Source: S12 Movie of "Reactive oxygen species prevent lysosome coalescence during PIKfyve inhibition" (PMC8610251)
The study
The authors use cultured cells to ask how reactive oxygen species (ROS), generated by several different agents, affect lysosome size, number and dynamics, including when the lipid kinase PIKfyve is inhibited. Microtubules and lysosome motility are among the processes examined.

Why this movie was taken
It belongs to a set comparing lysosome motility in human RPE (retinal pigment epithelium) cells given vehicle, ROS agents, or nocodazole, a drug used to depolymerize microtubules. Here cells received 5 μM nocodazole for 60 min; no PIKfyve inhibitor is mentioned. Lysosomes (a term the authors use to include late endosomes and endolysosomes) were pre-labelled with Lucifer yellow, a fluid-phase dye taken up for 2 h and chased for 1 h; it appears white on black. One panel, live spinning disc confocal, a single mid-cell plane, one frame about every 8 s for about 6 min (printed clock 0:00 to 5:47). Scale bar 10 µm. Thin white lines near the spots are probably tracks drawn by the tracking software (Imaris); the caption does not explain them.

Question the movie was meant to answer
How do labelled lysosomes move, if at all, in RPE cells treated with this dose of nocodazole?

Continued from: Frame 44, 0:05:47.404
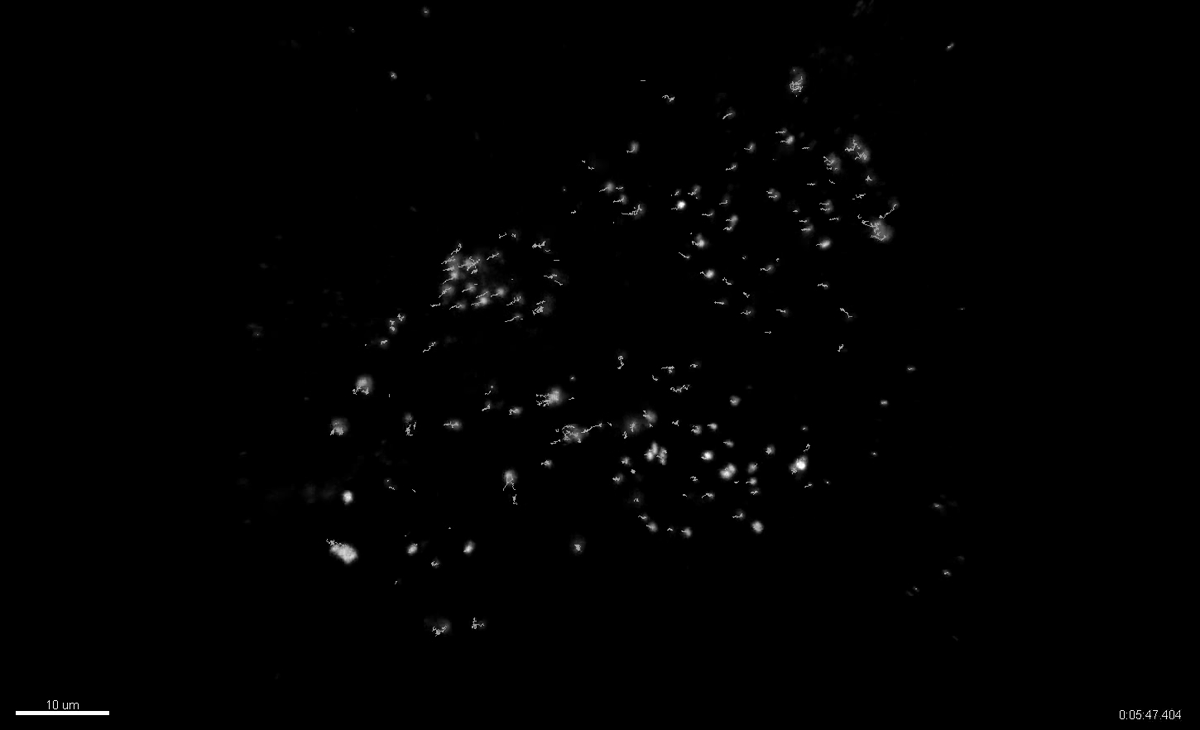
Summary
These RPE cells hold Lucifer yellow in their lysosomes. In untreated cells, kinesin and dynein normally carry such organelles in fast runs along microtubules. After 60 min in nocodazole, the lysosomes start scattered or loosely grouped (0:00) and nearly all keep the same neighbours to the end (5:47), as expected if motors have lost most of their tracks. A shared drift of about 0.9 µm explains much of the track length. A few lysosomes do more. One body at the far edge of the upper cluster stretches 2–2.5 µm and leaves a separate lysosome behind (0:17 to 0:33). One lysosome at the edge of the dense group probably swings about 2.4 µm (0:33 to 1:05). Two dim ones creep 1–1.5 µm and stop, one along the long central path (mostly 3:14 to 4:51). A touching pair closes into one rounded body (by 2:09), and the largest bright body alternates between lobed and compact shapes, so fusion is possible in the first and repacking likely in the second. Central lysosomes dim late while faint marginal ones brighten, which points to a shifting focal plane, perhaps with bleaching.

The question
Most labelled lysosomes stay confined: they wobble, drift and rearrange with neighbours, and only a few move beyond this, briefly or slowly. The movie answers this descriptive question clearly for the imaged plane; comparing 0:00, 2:57 and 5:47 shows the preserved arrangement. In the study's vehicle-treated RPE movie, about 13% of tracked 40 s displacements exceed 1 µm, against 0.2% here and 0.4% at 10 μM nocodazole, so 5 μM already confines lysosomes about as much as 10 μM. These are estimates from one field each, and overlaid tracks and lost spots make the vehicle value rough. Sampling every 8 s can miss brief runs, and moves out of focus are lost. The movie cannot show whether microtubules were fully lost; that needs tubulin staining and more cells.

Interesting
1. The far-edge body extends a thin process and leaves a lysosome about 2.4 µm away within 16 s, which then persists for minutes. It could be tubulation with scission, or a small lysosome slipping out. Kinesin can drive lysosomal tubules (PMC10203878), and actin on the endoplasmic reticulum marks lysosomal fission sites (PMC11245118), in other cells. Confidence is high for the separation, low for its mechanism. Test with a lysosomal membrane marker, labelled tubulin and actin, and imaging at about 1 s.

2. Two dim lysosomes creep at about 0.01–0.03 µm/s and then stop, too slow for ordinary motor runs. Actin pushing or short surviving microtubules are possible. Confidence is moderate for the motion, low for the cause. Test with latrunculin, a dynein inhibitor and labelled tubulin.

3. Drift differs by region: most upper lysosomes shift about 0.9–1.5 µm, most lower ones 0.5–0.9 µm. A rotation of roughly half a degree accounts for only part of this, so the cytoplasm may also be deforming; microtubule loss raises actomyosin contractility in other cells (PMC2705188). Confidence is moderate for the difference, low for the cause. Test with fixed fiducial beads and a ROCK or myosin II inhibitor.

4. The pair below the loose central group merges into one profile while moving about 1 µm across the drift by 2:09, and creeps on until about 4:00. Fusion or overlap in depth could explain the merging. Confidence is moderate for the motion, low for fusion. Test with a membrane marker and fast z-stacks.

